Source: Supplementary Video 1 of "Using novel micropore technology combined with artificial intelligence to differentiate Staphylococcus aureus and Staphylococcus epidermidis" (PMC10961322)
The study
The authors suspend cultured Staphylococcus aureus or S. epidermidis in PBS, place them on one side of a 3 µm pore in a 50 nm thick silicon nitride film, apply 0.1 V across it, and record the ionic current. The waveforms are used to train a classifier.

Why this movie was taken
It is a screen capture of a measurement combining microscopy and current recording. Left: live, label-free Olympus optical microscope view; the dark central spot is the micropore (3 µm, the only size guide; no scale bar) and the small dots are bacteria. Right: recording software with current traces at three time scales, axes in seconds; current sampled at 250 kHz. A particle counter is at the bottom. The data file name on screen appears to begin 'MSSA', suggesting methicillin-susceptible S. aureus, but the text does not state the species for this movie. Microscope video was taken at 30 frames per second; the trace axes advance by roughly 10 s over the clip.

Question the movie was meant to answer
How does the movement of bacteria near the pore relate to the ionic current recorded at the same time?

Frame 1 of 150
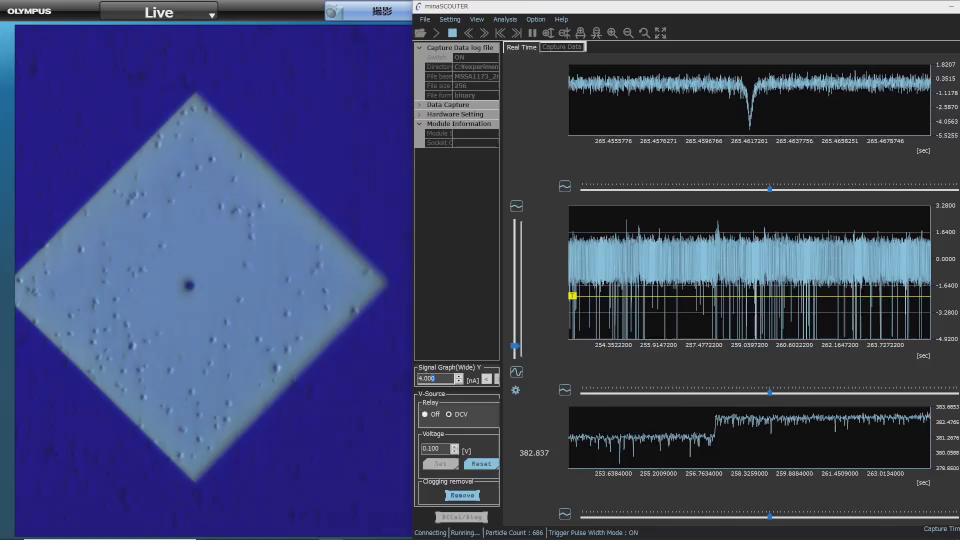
The system is a suspension of staphylococci in PBS above a thin silicon nitride window with one 3 µm pore. The cells are probably S. aureus, going by the file name. Staphylococci are non-motile cocci, typically just under 1 µm across, so Brownian motion, settling, fluid flow and the field move them. Teichoic acids make the wall net negative, so electrophoresis pulls cells toward the positive side, while electroosmosis along the charged film can oppose or aid this. Ions carry the current through the pore, and an intact coccus displaces electrolyte and briefly lowers it. Because the film is only 50 nm thick, the sensing zone is mostly the hemispheres of solution at the pore's two mouths. The experiment asks which cell movements there produce which current changes.

The pore is open and already passing cells: baseline is about 382 nA, close to that expected for 3 µm in PBS, and the counter reads 686. The latest pulse drops about 1% and lasts under 1 ms, which fits one coccus and is far shorter than a 33 ms video frame. Cells are scattered over the window, singly and in small groups, some perhaps stuck. An earlier baseline rise of about 1 nA may mark a cell leaving the pore's rim, but no image here shows it.

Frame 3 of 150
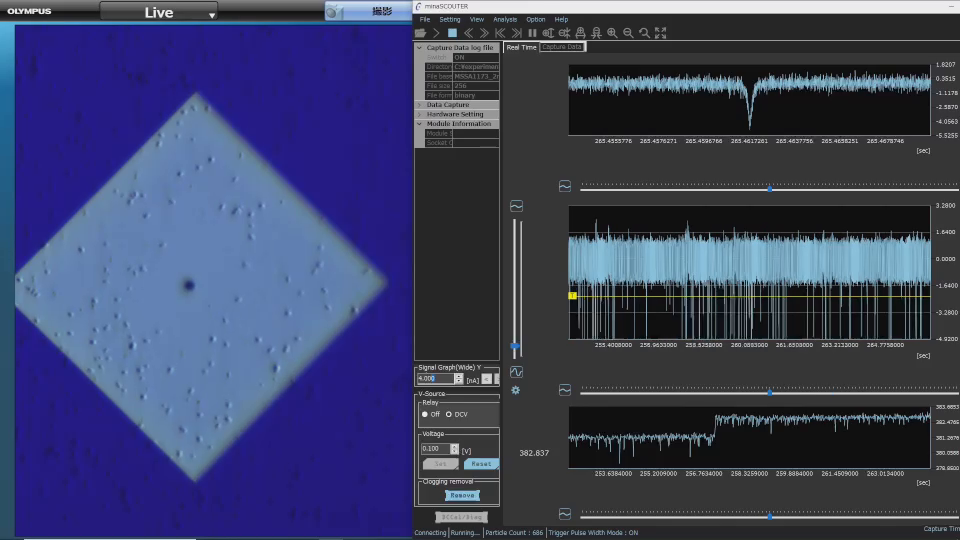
Cells near the film mostly stay put over this short interval. The small shifts, including those among the loose group beyond the pore, are no more than Brownian motion should give a micrometre-sized coccus in about a tenth of a second. No cell can be seen sitting on the pore's rim, and the counter stays at 686, so no new passage is registered.

The middle trace does gain about 1 s of record at once, from roughly 265.3 to 266.3 s, so cocci were still crossing briefly in that stretch. About four pulses pass the trigger line there. One is the 265.46 s pulse already on show at the top. The others, near 265.6, 265.8 and 266.0 s, are later crossings that the close-up trace does not show. It may not have been redrawn yet, or it may show only some of the crossings. Because the record arrives in blocks, a pulse cannot be paired here with a cell in the same image.

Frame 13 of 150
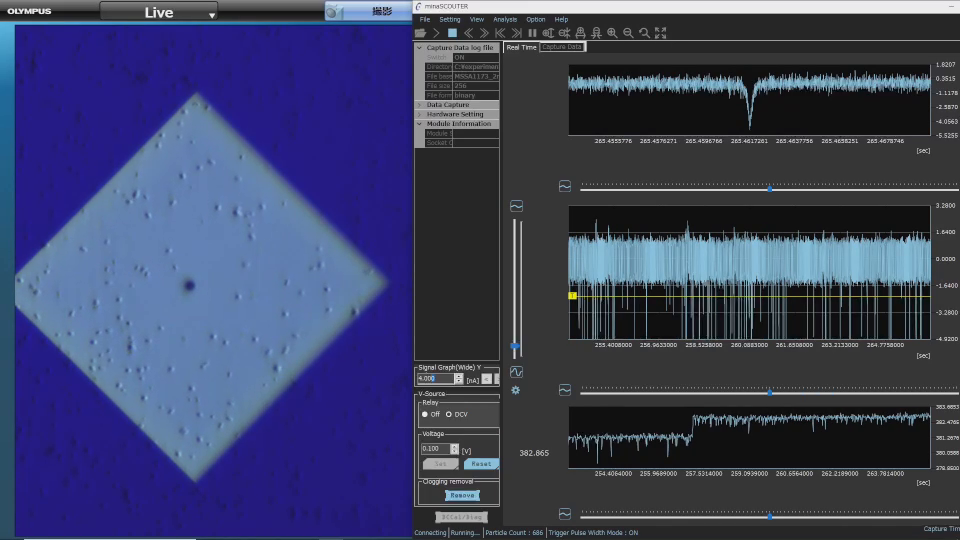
Cells within roughly 15 µm of the pore are being drawn into it. One coccus travels along the film from about 13 µm out to about 5 µm, then is gone by frame 13; other small bodies show at the rim around frames 10 and 11 and vanish within a frame or two. Motion straight toward the pore is not Brownian. It fits the electric field, and any flow it drives, converging on the opening. Bacteria with net negative walls are known to be driven electrophoretically through silicon nitride micropores (PMC5727063), so that is the likeliest force here, though the images cannot separate it from flow. Farther out, including in the loose group beyond the pore, cells only jiggle with no shared drift.

The counter stays at 686, so none of these disappearances is yet registered as a passage. The pore stays open: the wide trace gains about 0.8 s in two steps and holds level (reading 382.84, then 382.87 nA). By its axis that stretch lies within time already plotted above.

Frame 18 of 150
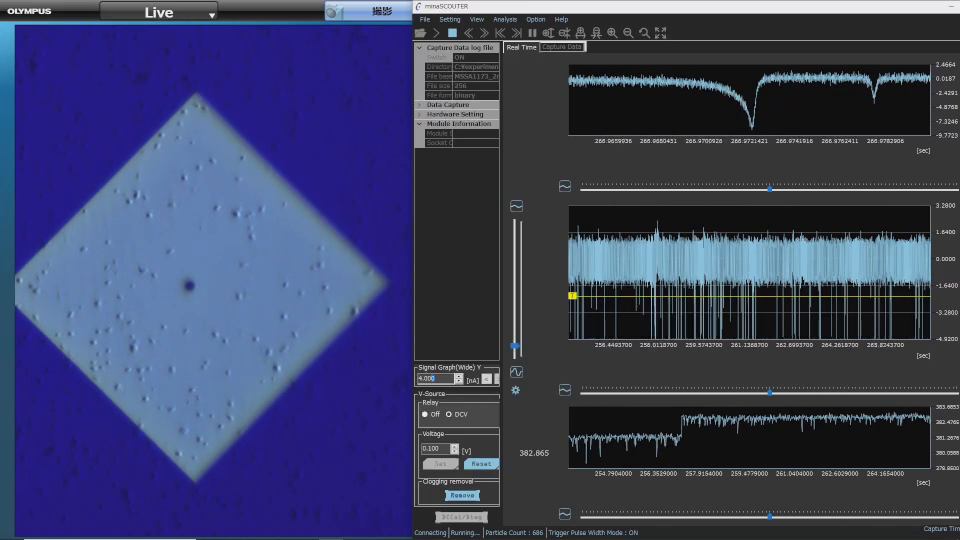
The pore registers two new crossings about 5.5 ms apart, in a close-up trace that jumps to 266.97 s. The first body lowers the current by about 8 nA, or 2%, roughly twice the earlier pulse. The current falls gradually over about 4 ms, then recovers within about 1 ms. The second pulse is brief and about 3 to 4 nA deep, as a single coccus would give.

The larger drop suggests more displaced electrolyte, perhaps an undivided pair, since staphylococcal daughter cells often stay attached. A single coccus passing close to the rim could also give it; beads crossing thin pores near the wall give deeper, slower pulses (PMC4985646). The slow onset and sharp end suggest that it crept along the film before being swept through.

The close-up current recovers, so neither body lodged. A coccus that had closed to about 6 µm is at the rim at frame 14 and gone by the next frame, so it was probably captured. The middle trace, now reaching about 267.4 s, also shows crossings near 266.85 and 267.1 s that the close-up skipped, so several pulses compete for this cell. The counter still reads 686.

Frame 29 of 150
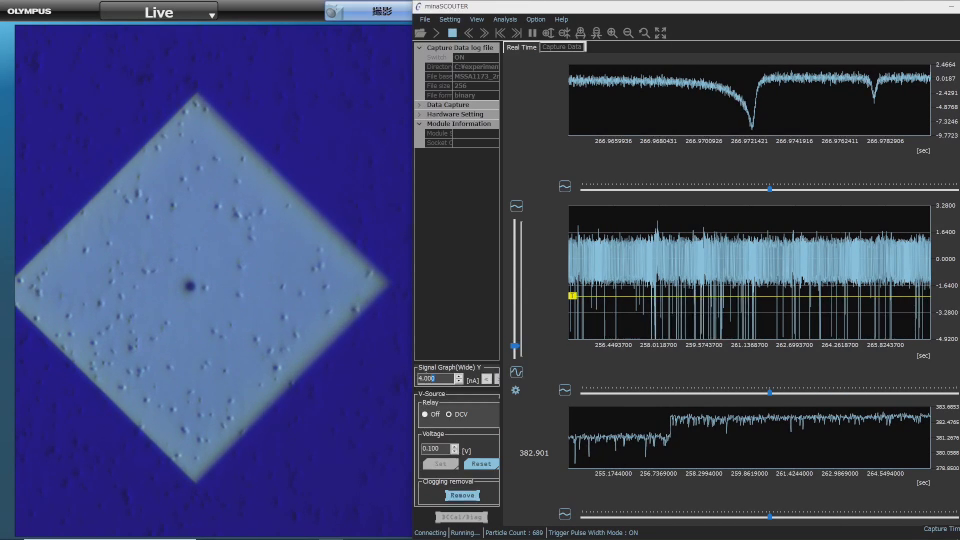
The pore has now had three more crossings registered, with the counter moving from 686 to 689, so the counter lags. Two of the three are probably the deep and shallow pulses already on show in the close-up trace, and the third may be a crossing outside its short window. The middle trace already held more pulses than that, so the counter probably registers only some crossings. It would also count a pair of attached cocci as one particle if they gave one pulse.

The pore stays clear. The wide trace gains about 0.4 s at a steady level, and its reading of 382.90 nA differs from before by only about 0.01%, so no coccus has lodged at the rim.

Cells keep being drawn in from different sides. One closes to about 5 µm of the pore's centre at frame 25 and is gone at 26, and another has come in to a similar distance by frame 29. The feeding zone is therefore visible on the film, although cells arriving out of focus may add to it. Farther out, cells only jiggle.

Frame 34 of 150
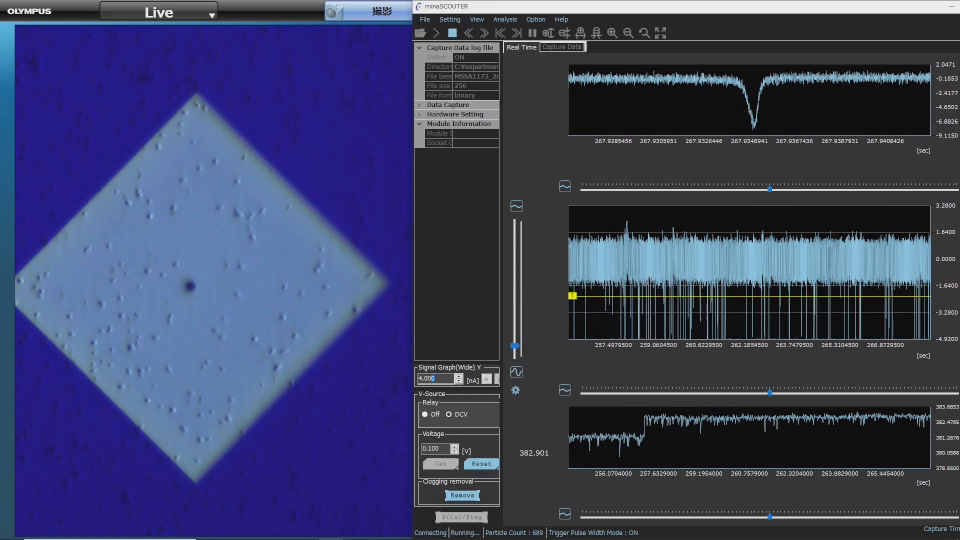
The pore registers one more crossing, at about 267.935 s, again lowering the current by roughly 8 nA, or 2%, but faster than the last deep one: it falls within about 1 ms, recovers in about half that, and shows no long ramp beforehand. Two bodies of similar depth thus took different times. Depth depends on displaced electrolyte and closeness to the rim, duration on speed and path. This body could again be an attached pair or an off-axis coccus, but it probably did not creep along the film as slowly.

The close-up current returns to baseline, so the body did not lodge. The wide trace, level to about 267.0 s, does not yet reach it. The middle trace gains about 1 s, to 268.4 s, and shows five or six crossings after 267.9 s. The close-up displayed only one of them, so it samples the traffic rather than recording all of it.

The coccus that lay about 5 µm from the pore at frame 29 is gone at frame 30, and small bodies again show near the rim around frames 31 to 33. Any of them could account for these pulses. The counter stays at 689.

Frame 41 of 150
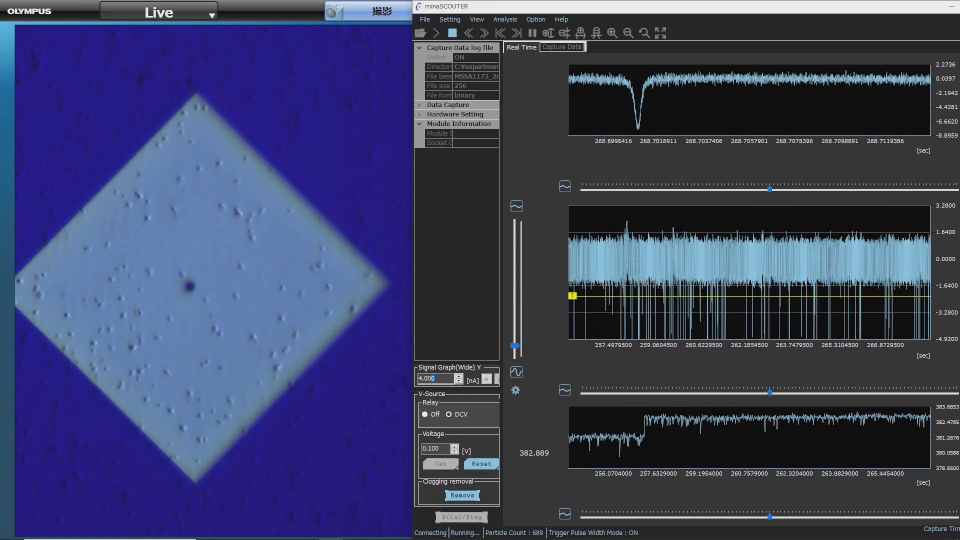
The pore registers two more crossings, at about 268.62 s and 268.70 s, roughly 80 ms apart. Each lowers the current by about 8 nA, or 2%, and full recovery shows that neither body lodged. The first falls gradually, with a slightly notched minimum, and recovers faster; the second is narrower, lasting about 1 ms, so that body probably passed faster or more directly.

The notch may be two attached cocci crossing in sequence, or one coccus skirting the rim; it is also small enough for noise to contribute. With 2% drops now recurring, I would lean less on pairs than before: single cocci travelling off-axis could plausibly give this depth, as beads near the wall do in other thin pores (PMC4985646).

Cells can now be seen feeding the pore at about this time. One presses against the rim at frame 37 and is gone in the next. At frame 39 two or three bodies crowd the rim, and a frame later only one remains, still closing in. The first pulse is displayed at frame 38 and the second by frame 41, so these cells are good candidates, though other crossings may lie between. The counter still reads 689.

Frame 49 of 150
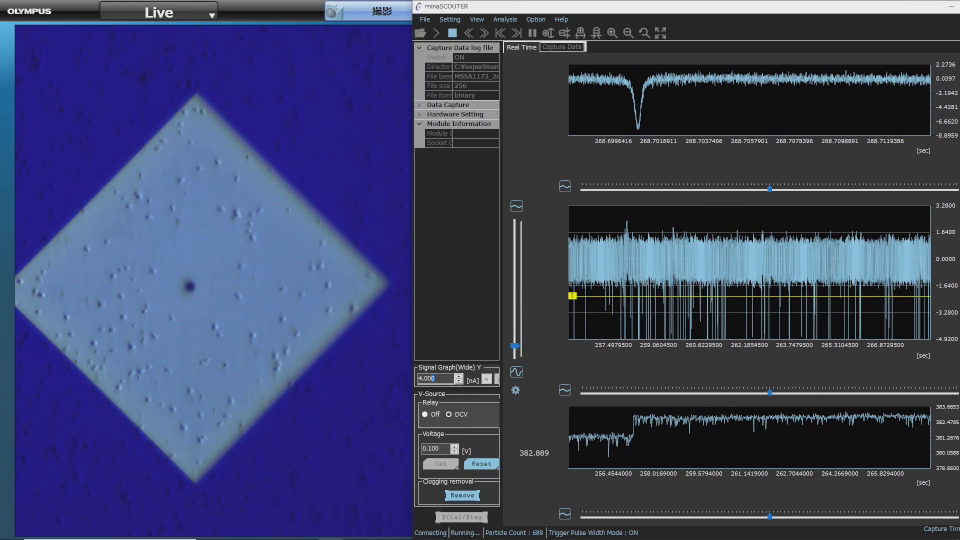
The pore goes on taking cells that its close-up trace does not show. A coccus reaches the rim at frame 42 and is gone at 43, and another, a few micrometres off on the opposite side, is gone a frame later. Yet the close-up still holds the 268.70 s pulse, and the counter remains at 689. Either these cells slipped out of focus, or, more likely, crossings went unregistered. From frame 45 no cell is visible within about 7 µm of the pore, so nearby supply on the film is briefly used up.

The wide trace gains about 0.4 s, reaching roughly 267.4 s, and stays level. It therefore now covers the crossings at 266.97 s, supporting the reading that neither body lodged. It shows only shallow dips where 8 nA pulses would run off its scale, so it probably averages over many milliseconds. It reports lasting changes at the rim rather than single passages, and does not yet reach the 268.62 and 268.70 s events.

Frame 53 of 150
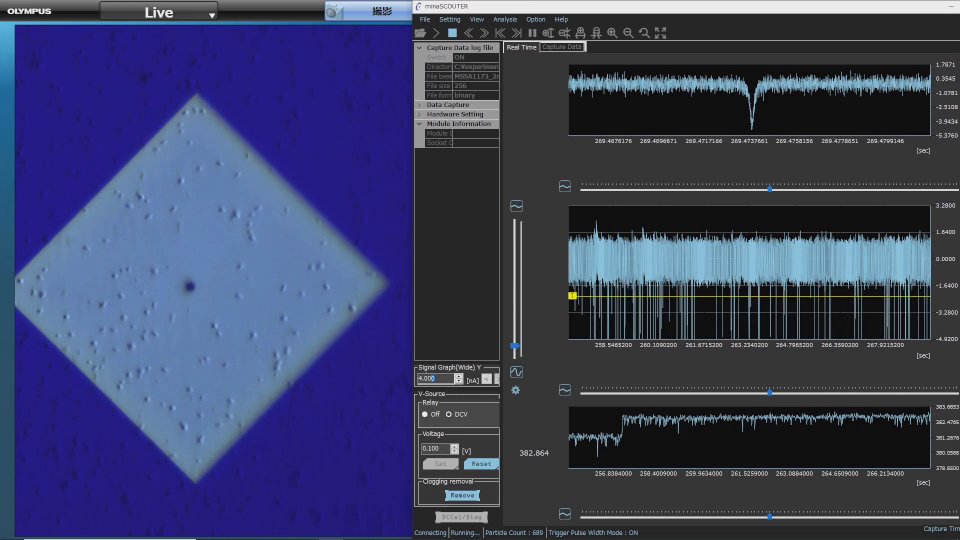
Two more bodies have crossed the pore, at about 269.338 s and 269.474 s, roughly 0.14 s apart. They lower the current by about 6.5 and 4.7 nA (1.7% and 1.2%), and each pulse is narrow, nearly symmetric and over within about 1 ms. That shape suggests each body entered and left at similar speed. The film around the rim is clear of visible cells over this stretch, so these bodies probably came from solution out of focus rather than creeping along the film.

Depths now run from about 4 to 8 nA, without a clean twofold step between singles and pairs. Blocked current scales roughly with cell volume, so a diameter difference of only about 11% would explain these two. Growing cocci differ about twofold in volume across the cell cycle, so single cells could cover the whole range, with path adding variation.

The close-up current returns to baseline, so neither body lodged; the wide trace, level to about 267.8 s, does not reach them. The middle trace, now to 269.5 s, adds crossings near 269.05 and 269.3 s that the close-up lacks. The counter remains at 689.

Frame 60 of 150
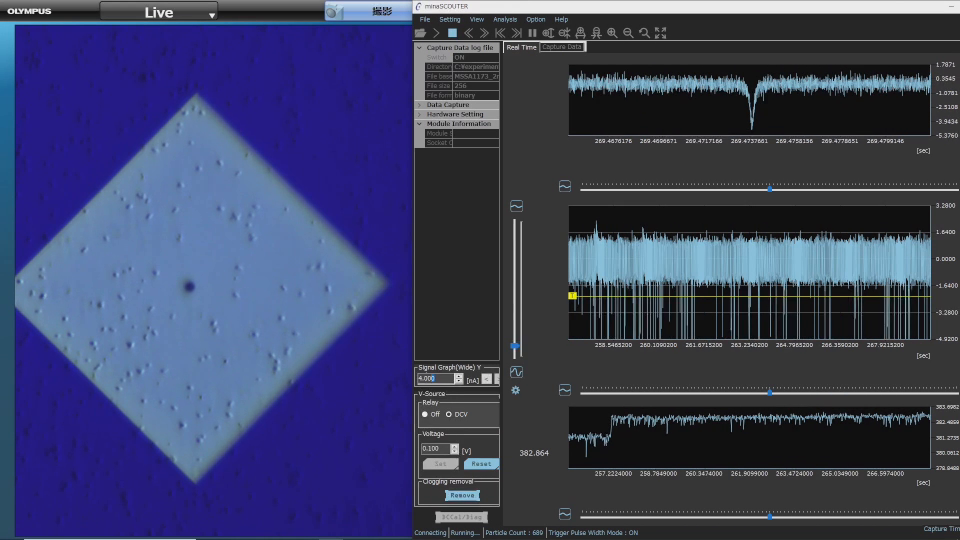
The pore draws in more cells from the film, although its close-up trace still holds the 269.474 s pulse and the counter stays at 689. A coccus comes in from about 10 µm, lies at the rim at frame 55 and is gone at 56. Two small bodies then close in together and have left view by frame 60. No pulse is displayed for any of them over roughly half a second, which again suggests that the close-up and counter miss part of the traffic.

The wide trace gains about 0.4 s and now ends near 268.2 s by its axis, so it takes in the 267.935 s crossing. Its baseline stays level, which supports that body having cleared the rim.

The middle trace shows threshold pulses packed more densely before about 262 s than after. Capture may have slowed as cells near the mouth were used up, though random arrival can also bunch pulses. Farther out, cells on the film only jiggle and the loose group shuffles.

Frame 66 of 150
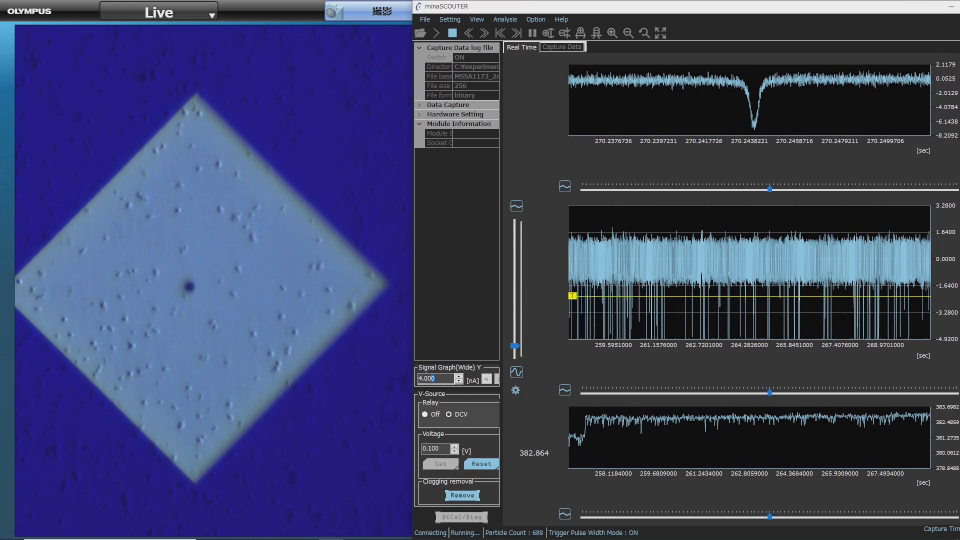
The pore registers one more crossing, at about 270.244 s. It lowers the current by roughly 7 nA, or nearly 2%, deeper than the 269.474 s pulse and somewhat broader, with a core of about 1 ms. The current falls only a little more slowly than it recovers. No cell stands clearly at the rim as this pulse is displayed, so the body probably came largely from solution out of focus. A larger coccus or an attached pair could give this depth.

The middle trace gains about 1 s, to roughly 270.5 s, and shows pulses bunched again in its recent part. This weakens my suggestion that capture slowed because cells near the mouth were used up; random arrival is simpler.

The wide trace now reaches about 269.0 s, so it covers the 268.62 and 268.70 s crossings, and it stays level: neither body lodged. The counter remains at 689. On the film, two cells lying close together travel toward the pore as a unit and are about 10 µm away by frame 66, direct evidence that cocci can arrive in pairs.

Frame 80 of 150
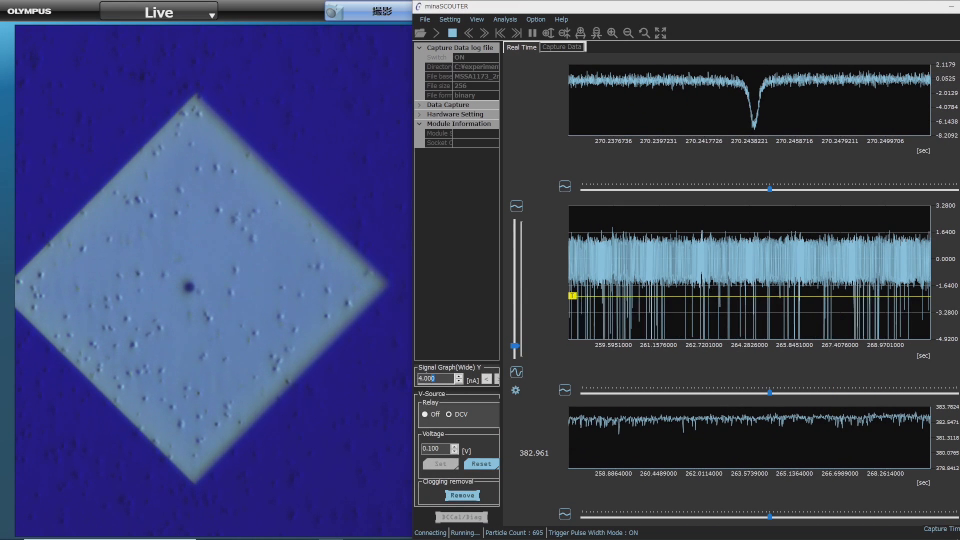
The pore takes in the travelling pair: the two cells move together down to the rim, are a few micrometres away at frame 70 and gone at 71. Other cocci follow, with bodies at the rim at frames 74 and 79. The close-up trace shows no pulse for any of them over nearly a second, so crossings are going unregistered.

The count rises by six, from 689 to 695, and exactly six pulses, from 267.935 to 270.244 s, have appeared in the close-up since it last moved. The counter therefore seems to follow the crossings selected for the close-up. Over the same stretch the middle trace shows about twice as many pulses past the trigger line, so the true rate is nearer five per second than two. Each counted pulse, shallow or deep, may be a single coccus or an attached pair.

The wide trace gains about 0.8 s, to roughly 269.8 s, and stays level through the 269.338 and 269.474 s crossings, so neither body lodged. Its old 1 nA step has scrolled away, leaving over 10 s of record with no lasting obstruction at the rim.

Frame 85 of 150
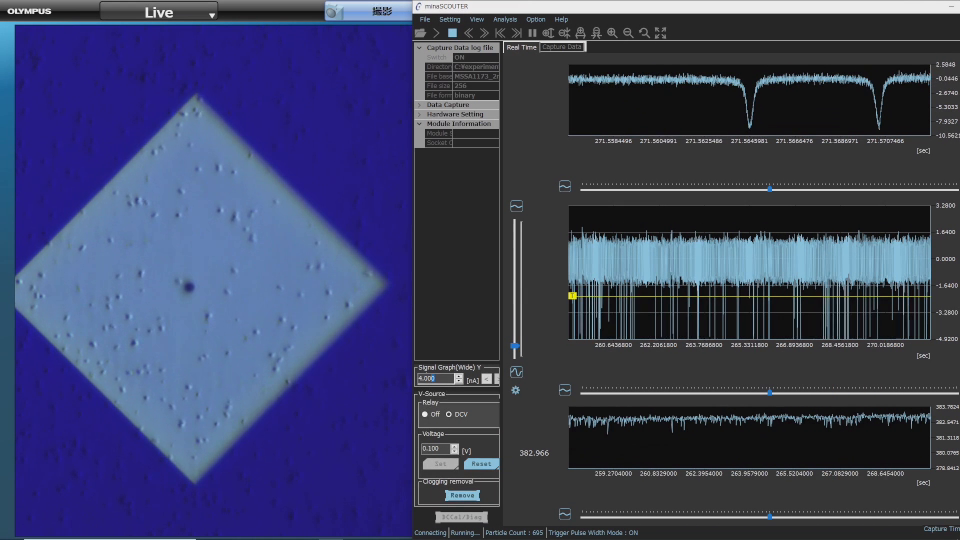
The pore registers three more crossings. The first, at 271.361 s, lowers the current by about 6 nA. The current sags for several milliseconds, steepens, then recovers in under 1 ms, as if a coccus crept inward near the film, perhaps off-axis, before being swept through.

Two bodies follow at about 271.565 and 271.570 s, only 5.8 ms apart. Each takes roughly 9 nA, or 2.4%, the deepest drops displayed so far, in a narrow, nearly symmetric pulse. Symmetry gives little sign of creeping, so larger cocci or attached pairs seem more likely here than a drag-slowed path. The current recovers between them, so they crossed as separate bodies. This is the second close couplet after 266.97 s. Cells may sometimes arrive in loose clusters, though two cases remain weak evidence.

On the film, a body presses against the rim at frame 81 and is gone at 82, a possible source of one of these pulses. Another coccus closes in and touches the rim by frame 85. The middle trace, now to 271.6 s, again holds crossings absent from the close-up, between about 270.6 and 271.2 s. The counter stays at 695.

